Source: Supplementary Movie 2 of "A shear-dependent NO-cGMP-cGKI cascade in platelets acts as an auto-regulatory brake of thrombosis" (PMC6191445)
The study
The authors use mice carrying a fluorescent cGMP sensor to follow cGMP in living platelets, in flow chambers and in injured vessels, and test what the NO-cGMP pathway does in thrombus formation.

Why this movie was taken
It records platelet cGMP in a living, anaesthetised mouse with no NO donor added. A cremaster muscle arteriole was injured mechanically (glass micropipette puncture) and filmed by spinning disk confocal microscopy. The FRET sensor cGi500 is expressed only in megakaryocytes/platelets. Left: YFP emission of the sensor (green), showing where platelets are, not the cGMP level. Right: CFP/YFP emission ratio in false colour, brighter colours meaning higher cGMP. White broken lines mark the vessel wall; blood flow direction is not marked in the frames seen. The printed clock runs from 00:00:00 to 00:01:37 (read as h:min:s), about 0.6 s per frame over 164 frames; the methods state 1 Hz. Whether zero is the moment of injury is not stated. Scale bar 20 µm.

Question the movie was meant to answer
How do thrombus size and the platelet cGMP signal behave over time, and how is the signal distributed within the thrombus?

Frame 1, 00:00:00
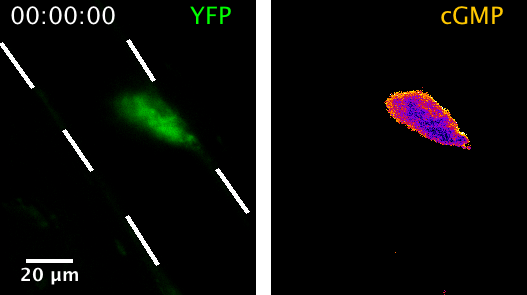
A platelet thrombus is already anchored to one wall of the injured arteriole, so this frame does not show the clot's beginning. Puncture normally exposes collagen and von Willebrand factor, which capture platelets. The captured platelets then release ADP and thromboxane and recruit more through fibrinogen-bridged integrin αIIbβ3. Opposing this, endothelial NO activates guanylyl cyclase in platelets, and the resulting cGMP acts through cGMP-dependent protein kinase I to dampen calcium release and integrin activation. When cGMP binds cGi500, FRET falls and CFP/YFP rises. With no NO donor added, the movie asks whether platelets make cGMP from the animal's own NO as the thrombus builds, and where.

The aggregate is about 40 µm long and reaches nearly halfway across a lumen roughly 45 µm wide, leaving a channel along the opposite wall. YFP shows densely but unevenly packed platelets; free-flowing ones are probably too fast and sparse to register. The ratio is low through most of the core and higher in a thin rim and at the blunt end. Surface platelets, exposed to flow, may hold more cGMP, but the ratio is least reliable at dim edges, so this gradient is provisional. One frame cannot tell whether the thrombus is growing or shedding.

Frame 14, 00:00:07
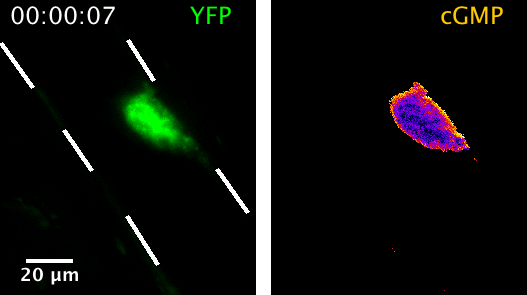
The thrombus becomes denser and rounder rather than much longer, as platelets pack into its blunt end. Its area in this plane barely changes until about 5 s, then grows by some 15% in under 3 s, while YFP within it rises by roughly 40 to 50% over the interval. The blunt end, first dim and drawn in by about 3 µm, becomes densely packed, and a small knob appears there against the vessel wall. Recruitment of circulating platelets and tighter αIIbβ3-mediated packing probably both contribute, though a shift of the thrombus into the focal plane could also brighten it. The tapered end slides about 6 µm along the wall over the first 4 s, then loses that length within one frame, so its platelets are loosely held and are either shed or pulled back; no detached piece is visible. The taper suggests this end is downstream.

The ratio falls in the core and across most of the blunt end as these regions brighten. Where YFP brightness is matched, however, the ratio does not fall and even creeps up slightly. The darkening therefore does not show that newly packed platelets hold less cGMP, and the earlier high ratio at the blunt end is weak evidence for a cGMP-rich zone.

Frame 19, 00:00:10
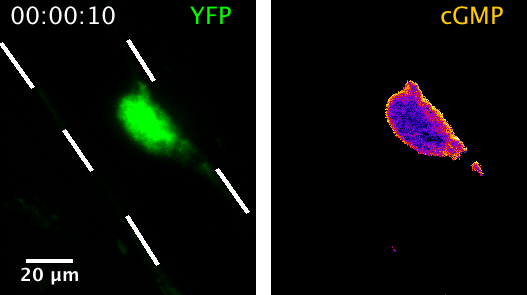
The thrombus keeps accumulating platelets, bulging about 3 µm further into the lumen and gaining nearly a fifth in area, mostly at its flank and blunt end, while its wall-side edge barely moves. YFP brightens steadily through the body, consistent with captured platelets being drawn together by αIIbβ3, although a focus shift could still contribute. The knob by the wall becomes more distinct. Beyond the tapered end, a small platelet cluster enlarges beside the wall instead of being carried away. Faint YFP joins it to the main mass, so it is probably adherent platelets in a thin tail, and its isolation in the ratio panel reflects dimness.

The core stays low, but outside it the ratio starts to rise: regions of the same YFP brightness read higher than at 7 s, and so does the rim. Simple dimming cannot explain a change at equal brightness, so cGMP may be increasing in the outer platelets as the thrombus builds. The higher-ratio band is broader on the wall side than on the lumen side. The small cluster has the same wall-facing bias, which points to slight channel misalignment more than to NO from nearby endothelium.

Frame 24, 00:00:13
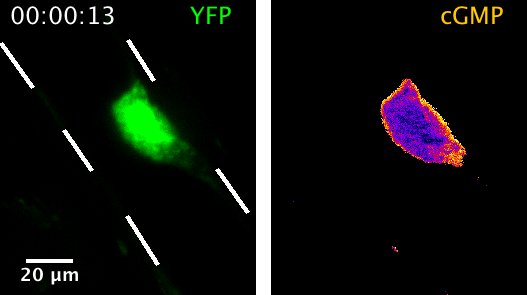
The thrombus keeps growing on its lumen side while its attachment to the wall holds. Newly captured platelets fill the notch between knob and blunt end, turning the knob into the corner of a broad shoulder, and the lumen-facing surface advances another 2 to 3 µm. The tapered end also thickens toward the lumen. The small cluster beyond it persists for about 2 s, then fades within about 1 s, leaving only a faint YFP tail. Weakly held platelets may have been sheared off or slipped out of focus; no departing piece is visible. Gain at the blunt end and loss at the tail fit a downstream taper.

The core remains the lowest region, but its ratio edges up even as its YFP brightens, and the outer body also reads slightly higher at equal brightness. A modest cGMP rise accompanying growth is therefore plausible. The conspicuous high-ratio patch that widens at the tapered end is not good evidence for a separate local rise: its platelets are dim throughout, and the patch reads no higher than equally dim parts of the thrombus elsewhere.

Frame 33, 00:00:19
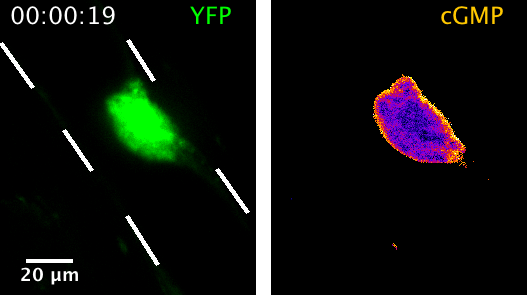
The thrombus keeps recruiting platelets at its lumen-facing and blunt surfaces, advancing about another 2 to 3 µm into the channel and gaining about a fifth in area while its wall-side attachment holds. Dense YFP also spreads into the base of the tapered end, so platelets are now packing there too, probably through αIIbβ3 bridging. The knob widens and stands out again as a separate lobe beside the wall, so the notch next to it was not permanently filled.

The faint tail extends along the wall around 15–16 s, persists to about 18 s, then largely fades. This second cycle at the same place suggests platelets are held loosely and lost repeatedly in a sheltered downstream zone, though small focus shifts could produce the same flicker.

The core is still the lowest region. Across the outer body, the ratio at equal YFP brightness continues its slow climb since 7 s, and the rim brightens with it, so platelet cGMP may be rising as the mass grows. The high-ratio patch at the tapered end shrinks as YFP fills its base, as expected if dim signal had been inflating it.

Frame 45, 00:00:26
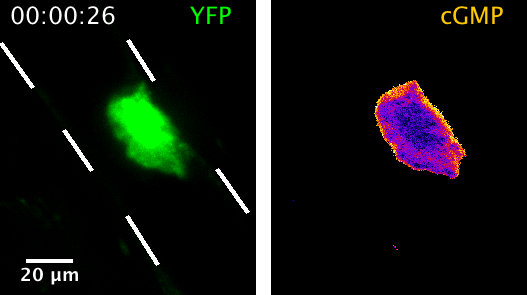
The thrombus is reshaping as it grows: platelets accumulate or are carried toward the tapered end while the blunt end recedes. Its wall-side attachment still holds. Between 20 and 22 s the knob loses its outer bulge, and the blunt end draws back about 2 µm. A thin spike also shoots about 7 µm from the tapered end at 20–21 s and is gone in the next frame, another brief tail of weakly held platelets. The same end then gains a more durable lobe on its lumen side, extending about 6 µm, gradually and then faster in the last second. Flow drag probably shifts weakly bridged platelets downstream, although new capture there or a focus change could contribute.

The lobe's YFP is dimmer than the compact body, resembling the loose shell around a tightly packed core described in mouse thrombi (PMC8745592). cGMP reads lowest in the core and somewhat higher in the lobe, but parts of the lobe's outer edge remain low, so dimness does not always raise the ratio. The high-ratio band at the blunt end broadens after 22 s as YFP thins there. This could be higher cGMP in looser platelets, but channel misalignment could also explain such an uneven rim.

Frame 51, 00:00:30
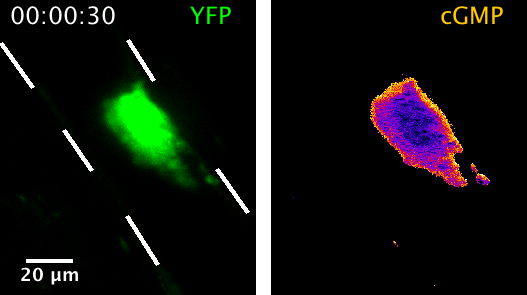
The thrombus is being drawn out at its tapered end: the new lobe stretches about 5 to 6 µm farther along the vessel, mostly by 28 s, while narrowing and dimming. Platelets probably slide past one another as flow pulls on weak αIIbβ3 bridges, some being lost, though no departing piece is visible. The compact body stays anchored, and the blunt end regains about 2 µm, so its earlier retreat was not lasting loss.

Beyond the tip, a small platelet cluster reappears beside the wall from 27 s and brightens in place until 30 s. Its fixed position suggests adhesion to the wall or to dim tail platelets, in the zone where clusters appeared before; some may have come from the lobe.

Core cGMP stays low without a clear trend. The lobe's once low-ratio outer edge now reads higher as its YFP thins, consistent with either more cGMP in looser platelets or an unreliable dim-edge ratio. The cluster repeats the rim pattern, low inside and high outside, despite being so small, which favours a substantial edge effect.

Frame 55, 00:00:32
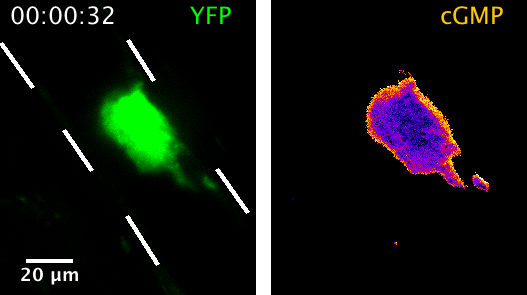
The thrombus is losing and rebuilding its loose tail while its compact body grows. At the tapered end, the lobe's outer 5 to 6 µm drops out within one frame after 30 s. A narrower strand then extends from its base and recovers that length by 32 s. Flow probably shears or shifts weakly bridged platelets while more firmly held ones are drawn out, although movement through the focal plane could also make the tip vanish and return.

The blunt shoulder and lumen-facing flank meanwhile advance about 3 µm, and the lumen-side corner near the tapered end fills steadily downstream, with brighter YFP. Recruitment and sliding of platelets probably both contribute.

The small cluster shifts a few micrometres toward the mass and back, so it is less fixed than I described; it may hang on a dim platelet tether.

Core cGMP stays low, and the filling corner reads lower than before. The cluster is now high mainly on its wall-facing side, like the main mass, which strengthens channel misalignment as an explanation for the rim's asymmetry.

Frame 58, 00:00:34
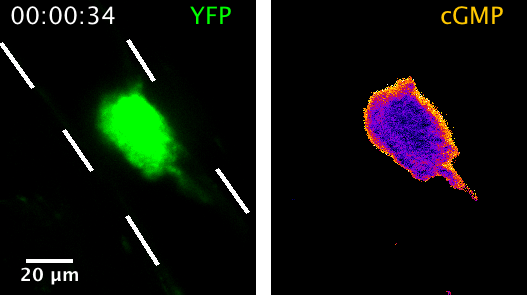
The thrombus is consolidating at its downstream base while its loose tail keeps turning over. The strand lengthens about 4 to 5 µm and meets the small platelet cluster by 33 s, which supports a dim platelet tether between them. In the next frame, well under a second later, the cluster is gone. Flow probably sheared it off or dispersed it, though it may have left the focal plane; no departing piece is visible. The strand survives, then dims and thins at its tip by 34 s, as though its last weakly bridged platelets are being drawn out or lost.

Meanwhile the compact body's lumen-side corner advances steadily about 5 to 6 µm downstream with rising YFP, and the blunt shoulder gains 1 to 2 µm. Sliding under drag and fresh recruitment remain hard to separate, but the body is not shrinking as its tail sheds.

Core cGMP stays low, and the low zone spreads into the filling corner. The strand reads higher only where it thins, again fitting an edge effect.

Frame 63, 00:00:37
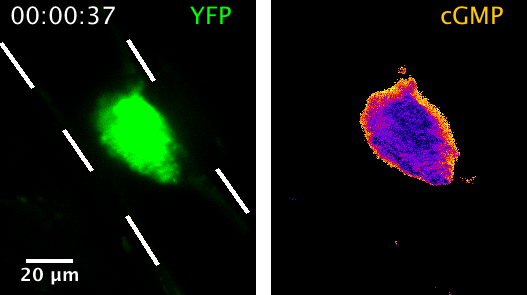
The thrombus trades its loose strand for a compact downstream end. Most of the strand disappears within one frame after 34 s, leaving a short stub, probably because flow shears off or displaces weakly bridged platelets. A focus shift remains possible, as faint YFP persists along its path and no departing piece is visible. By 35 s dense platelets have filled the notch beside the stub. The dense end then advances more slowly, about 5 µm along the vessel over the interval, into a blunt point. Platelets sliding downstream and being held by αIIbβ3 bridges would explain this, with fresh capture contributing.

The blunt shoulder also gains 1 to 2 µm, so the body is not simply being carried downstream.

cGMP stays low in the core and in the newly packed tip, almost to its lumen-facing edge. The ratio band widens slightly at the dim shoulder and on the wall side near the tip, so looser platelets there could hold more cGMP, but edge and alignment effects remain equally plausible.

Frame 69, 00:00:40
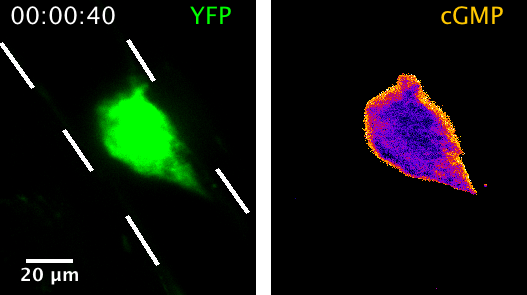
The thrombus reaches its largest section so far, almost three times its starting area, and draws out a new downstream tail, so the compact point seen at 37 s was not a settled end. At its widest it leaves only about 7 µm of open channel in this plane, against more than 20 µm at the start, so flow past its surface may be strongly accelerated. The tip creeps forward about 4 µm until the last frame, then jumps roughly 6 µm into a tapering spike that leans back toward the attachment wall. Its continuity with the body fits platelets sliding under drag as weak αIIbβ3 bridges give way, with local capture or a focus shift possible in so fast a step. The blunt shoulder and lumen-side corner recede 1 to 2 µm, so reshaping accompanies the growth. The wall-side knob thickens as platelets accumulate or pack there.

The core stays low, but at equal YFP brightness the outer body now reads clearly higher than in the small early thrombus. In flow chambers this group's abstract reports fast NO-driven cGMP in thrombi under flow, and in this injury model rising cGMP during growth (PMC4565127); the movie fits such a rise outside the core. Its wall-facing concentration may still be channel misalignment.

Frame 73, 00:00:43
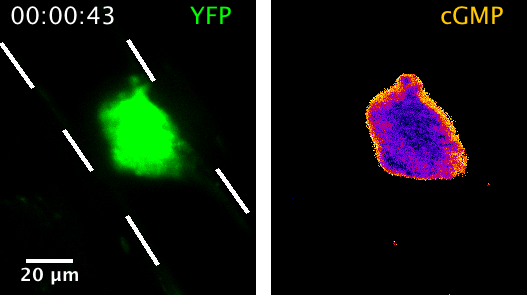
The thrombus loses its new tail almost as quickly as it formed, while its compact body is pushed or dragged downstream along the lumen side. The spike dims at 41 s, then drops below the ratio panel's detection by 42 s, blunting the end by about 8 µm. Faint YFP still trails from it, so its platelets have probably thinned out through shearing or left the focal plane rather than broken off as one piece; no departing fragment is visible.

From 42 s the lumen-side corner swells about 6 µm downstream with dense YFP, while the shoulder behind it recedes about 2 µm. This pairing favours platelets sliding under drag over capture alone. The wall attachment holds.

Core cGMP stays low, including in the swelling corner, and the knob gains a low-ratio centre as its YFP sharpens. The tail's ratio rose just as it dimmed, which again suggests signal loss rather than a cGMP rise in its platelets.

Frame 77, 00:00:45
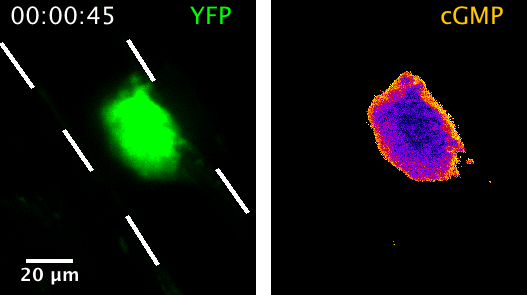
The thrombus is being streamlined by flow: its compact body rounds off on the lumen side while loosely held platelets thin out at the downstream, wall-facing side. The lumen-side corner that had just swollen is pared back about 4 µm, gradually and then more clearly after 44 s, while the downstream end moves only about 1 µm. Its weakly bridged platelets were probably swept along the surface or shed, though a focus shift could contribute, since YFP at that end also dims.

On the wall-facing side, signal erodes from 44 s, leaving a short spur and a separate cluster 2 to 3 µm across, perhaps only a few platelets. Faint YFP persists around it, so it may still be tethered. The wall attachment holds.

Core cGMP stays low. The corner's lowest-ratio patch gives way to intermediate values several micrometres inside the edge. Looser platelets there may hold more cGMP, but the simultaneous YFP loss keeps that uncertain. The swelling at 43 s was therefore transient, not stable growth.

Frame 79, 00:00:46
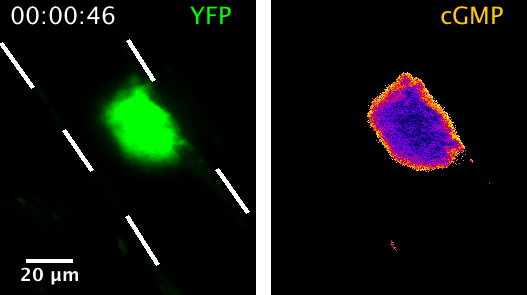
The thrombus sheds or displaces the loose outer layer of its downstream end, while the compact body beneath it stays put. This layer dims first and then disappears within about a second, shortening the end by roughly 5 µm and leaving a sharper boundary of dense YFP. Flow probably strips away platelets held by weak αIIbβ3 bridges, while more tightly packed ones resist. A focus shift could also remove a dim skirt this quickly, and no departing piece is visible. The tethered cluster on the wall-facing side shrinks to a speck, but the spur and wall attachment persist.

Core cGMP stays low. As the outer layer dims, its ratio rises across a band about 5 µm wide; once it is gone, low values reach nearly to the new edge. The intermediate ratios I noted at 45 s therefore belonged to this transient layer and did not mark a lasting cGMP rise in the body. Looser platelets may hold more cGMP, but the rise again accompanies signal loss.

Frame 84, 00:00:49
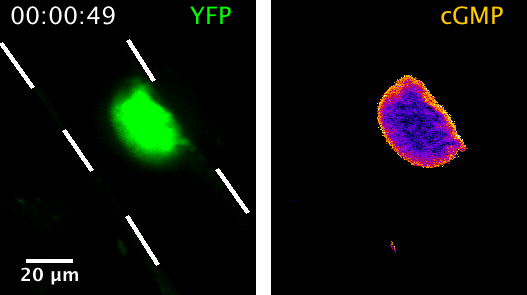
The thrombus is losing its outer layer on the upstream, lumen-facing side too, so it is now smaller in profile and no longer just turning over its tail. The blunt shoulder barely moves until 48 s, then drops back 2 to 3 µm within one frame and recedes more slowly to a total of about 4 µm, leaving a smooth oval. The downstream end retracts only about 1 µm, so platelets leaving the shoulder do not visibly pile up there. Flow probably sheared off weakly bridged ones, although compaction or a focus shift could contribute and no departing piece is visible. The wall attachment and spur hold, while the speck beyond the spur disappears.

cGMP stays low in the core. The intermediate ratios inside the shoulder vanish with its outer layer, and a thin high rim re-forms at the new boundary. A rim that follows each new edge this quickly fits an edge effect, although newly exposed platelets could also respond to local NO.

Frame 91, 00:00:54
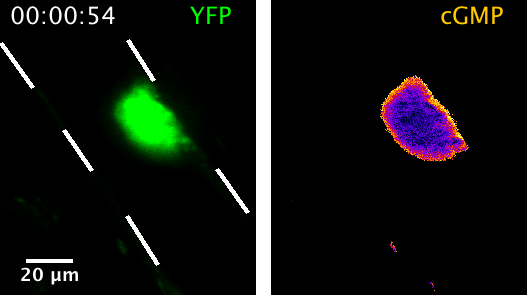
The thrombus keeps shrinking, now by gradual trimming rather than abrupt loss of whole layers. Its lumen-facing flank and the lumen side of its downstream end draw back about 3 to 4 µm. Upstream, the shoulder beside the knob is pared down around 51 s, so the knob stands out again. Flow is probably removing the last weakly bridged platelets, and αIIbβ3-driven contraction of the body could also pull its edges inward. A slow focus drift remains possible. The wall attachment holds, and so does the wall-side spur, whose platelets therefore seem better anchored than the tails that came and went.

The core stays low. Outside it, the ratio is now falling along with size: a zone a few micrometres inside the boundary reads lower than at 49 s, and so do regions of equal YFP brightness. The earlier rise was therefore reversible, consistent with cGMP declining as the thrombus gets smaller and the channel reopens, although less out-of-focus light from a thinner mass could contribute. Low values extend into the spur and toward the knob's base, so small platelet groups can read as low as the body where signal is strong. The rim follows the receding edge and stays brightest facing the wall, which fits edge and alignment effects.

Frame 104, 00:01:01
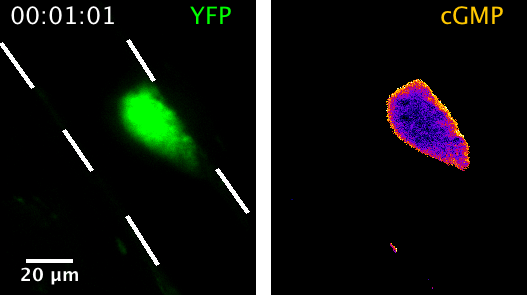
The thrombus is being remodelled into a narrower teardrop rather than simply continuing to shrink. Its lumen-side downstream corner creeps along the vessel through most of the interval, filling the notch beside the wall-side spur by about 1 min, and the joined tip ends roughly 7 µm farther downstream. Meanwhile the upstream shoulder recedes 2 to 3 µm and the lumen-facing flank draws in by about 2 µm, while the wall-side attachment holds. Gain at one end with loss at the other favours platelets sliding under drag as weak αIIbβ3 bridges break and re-form, although new capture, some shedding or a focus shift could contribute. The re-extension shows that the trimming I described at 54 s was not lasting one-way loss.

The new tip's YFP is dimmer than the compact body, so its platelets are probably more loosely packed, and dim signal could explain its slightly higher ratio. The core stays low. The rim and the outer body keep falling at equal YFP brightness, although area now changes little, so the loss of outer-platelet cGMP, if that is what the ratio reports, lags behind the main shedding by several seconds.

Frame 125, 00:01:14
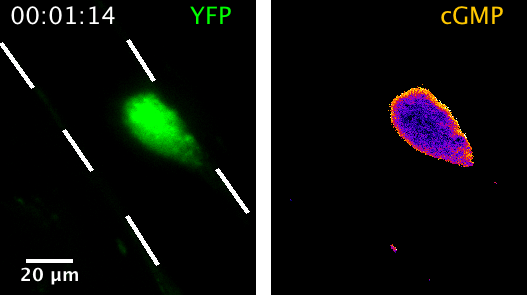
The thrombus goes through another cycle of tail formation and loss while its compact body stays on the wall, slightly smaller. Its downstream end draws out gradually into a narrow strand, about 10 µm longer by 1 min 8 s, as its base thins. Flow is probably sliding platelets along weak αIIbβ3 bridges. Most of that length is then gone by 1 min 10 s, and the remaining stub by 1 min 14 s. Shearing fits best, but no fragment is seen leaving, and a focus shift could contribute. The new tip seen at 1 min 1 s was therefore not stable. The wall-side spur beside it stays in place, supporting firmer anchorage.

The upstream knob recedes about 3 µm, mostly by 1 min 6 s, through platelet loss or compaction.

The core stays low, and the outer body's ratio at equal YFP brightness settles back to about what the small thrombus showed at the start. At full stretch, the strand's outer part reads lower than the thin neck joining it to the body, so loose tail platelets are not uniformly cGMP-rich; the neck's higher ratio may reflect weak signal.

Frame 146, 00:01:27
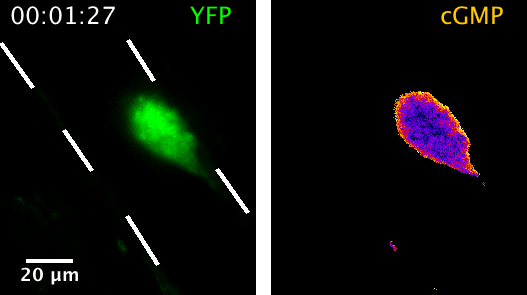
The thrombus is slowly redistributing platelets downstream, now as gentle creep rather than repeated tail loss. Its tip narrows and lengthens about 4 to 5 µm, roughly half of this by 1 min 16 s, with a faint YFP thread continuing beside the wall. Meanwhile the upstream edge recedes 1 to 2 µm, and YFP dims by about a tenth in the upstream core while brightening by a tenth to a quarter in the downstream third. Slow sliding of platelets under drag fits this best, though upstream loss or a change in focal depth could also contribute. The wall attachment holds, as does the spur, whose notch with the tip deepens until about 1 min 20 s and then partly fills. The section area stays constant, so recruitment and loss may be nearly balanced.

The core's ratio drifts up slightly and the upstream rim broadens, but only as YFP dims there; at equal brightness the ratio is unchanged. This drift is therefore better explained by weakening signal than by rising cGMP, and the downstream platelets that brighten do not read higher.

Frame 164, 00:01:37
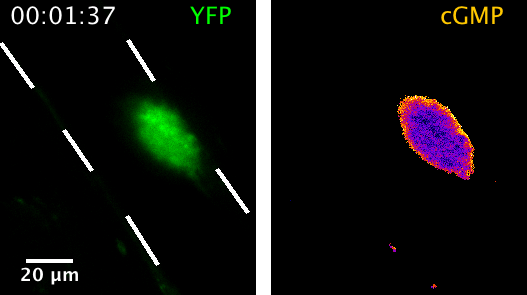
The thrombus keeps shifting its platelets downstream, packing them into a broad end instead of drawing out another long tail. The narrow tip shortens and blunts within about a second, and the YFP thread beyond it fades. From about 1 min 32 s the end then fills out on both its wall and lumen sides, absorbing most of the spur's notch. Meanwhile the upstream edge recedes about 2 µm, and YFP there dims and evens out along the body. Slow sliding under drag, with αIIbβ3 bridges breaking and re-forming, fits this best, though shedding, new capture or focal drift could contribute. The wall attachment holds, and the section stays about half as large again as at the start.

The ratio is low through the body to the end of the recording, including the newly filled downstream end. The core drifts up a little further and the high rim broadens upstream, but both accompany weakening YFP, and the ratio at equal brightness stays flat. Over the whole movie, the deep core shows no sustained cGMP rise. Outside it, the brightness-matched ratio rose as the thrombus grew to about 40–45 s and returned to its starting level as it shrank, which fits a reversible cGMP signal in the outer platelets, although edge and haze effects are not fully excluded.

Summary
Platelets captured at a vessel injury recruit others through ADP, thromboxane and αIIbβ3 bridges, while NO-driven cGMP normally restrains them through cGMP-dependent protein kinase I. A thrombus already lined the wall at 0 s. Its section grew from about 5 s, from 480 to nearly 1,400 µm² at 40 s, when it was about 60 µm long including its tail and left only about 7 µm of channel in this plane. Loose strands and clusters repeatedly extended and vanished at the presumed downstream end. From 43 to 49 s the thrombus lost its outer layers, leaving a smooth oval. It then shrank slowly, regrew a tail that peaked near 1 min 8 s, and crept downstream. By 1 min 37 s it was about 44 µm long and 730 µm² in section, still half as large again as at the start. Flow probably drags and shears weakly bridged platelets, although focus shifts may contribute. The core stayed lowest in ratio, but outside it the ratio rose and fell with thrombus size.

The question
The movie answers this largely. Size is clear in optical section: growth to about 40 s, abrupt loss by 49 s, slower shrinkage to about 1 min 12 s, then a plateau. The cGMP signal is low in the deep core and higher toward the periphery. Compared at equal YFP brightness, the ratio outside the core climbed during growth by about 8% of the displayed scale, was highest around 40–45 s, and returned to its starting level by 1 min 14 s. Dimming or bleaching alone would not produce this rise and fall. It agrees with a report that endogenous cGMP increases during thrombus growth in this injury model (PMC4565127). Part of the outermost rim is probably an edge effect: in the companion laser-injury movie, thrombi lacking platelet NO-GC keep a thin raised edge of about 1 µm. Those thrombi nevertheless read lower than controls throughout on a shared colour scale, so much of the signal there depends on NO-GC. Without calibrated ratios, a pre-injury baseline or NO blockade in this vessel, this movie cannot show that cGMP limited growth.

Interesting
1. The peripheral ratio peaked as the channel was narrowest and shedding began. In the companion flow chamber with NO present, the signal fell quickly when flow stopped and recovered when it resumed, so faster flow past a large thrombus could raise platelet cGMP and act as a brake. I am fairly confident the ratio tracked size and much less of the cause: laser thrombi without NO-GC showed no such rise at matched brightness, but neither did their control. Measuring local shear and ratio in mechanically injured NO-GC knockout vessels would test it.

2. Downstream tails turned over within seconds, while the wall-side spur persisted from about 45 s until the filling end largely absorbed it after 1 min 32 s. Platelets there may be more activated or bound to exposed matrix. I am moderately confident of the difference in stability. Fast three-dimensional imaging with P-selectin and fibrin labels, under αIIbβ3 blockade, would test it.

3. The rim was strongest facing the wall and upstream in every period, and small detached clusters were also higher on their wall-facing side. A constant direction whatever the shape favours a channel offset over endothelial NO. Registration beads, a cGMP-insensitive sensor and thrombi on the opposite wall would settle it.

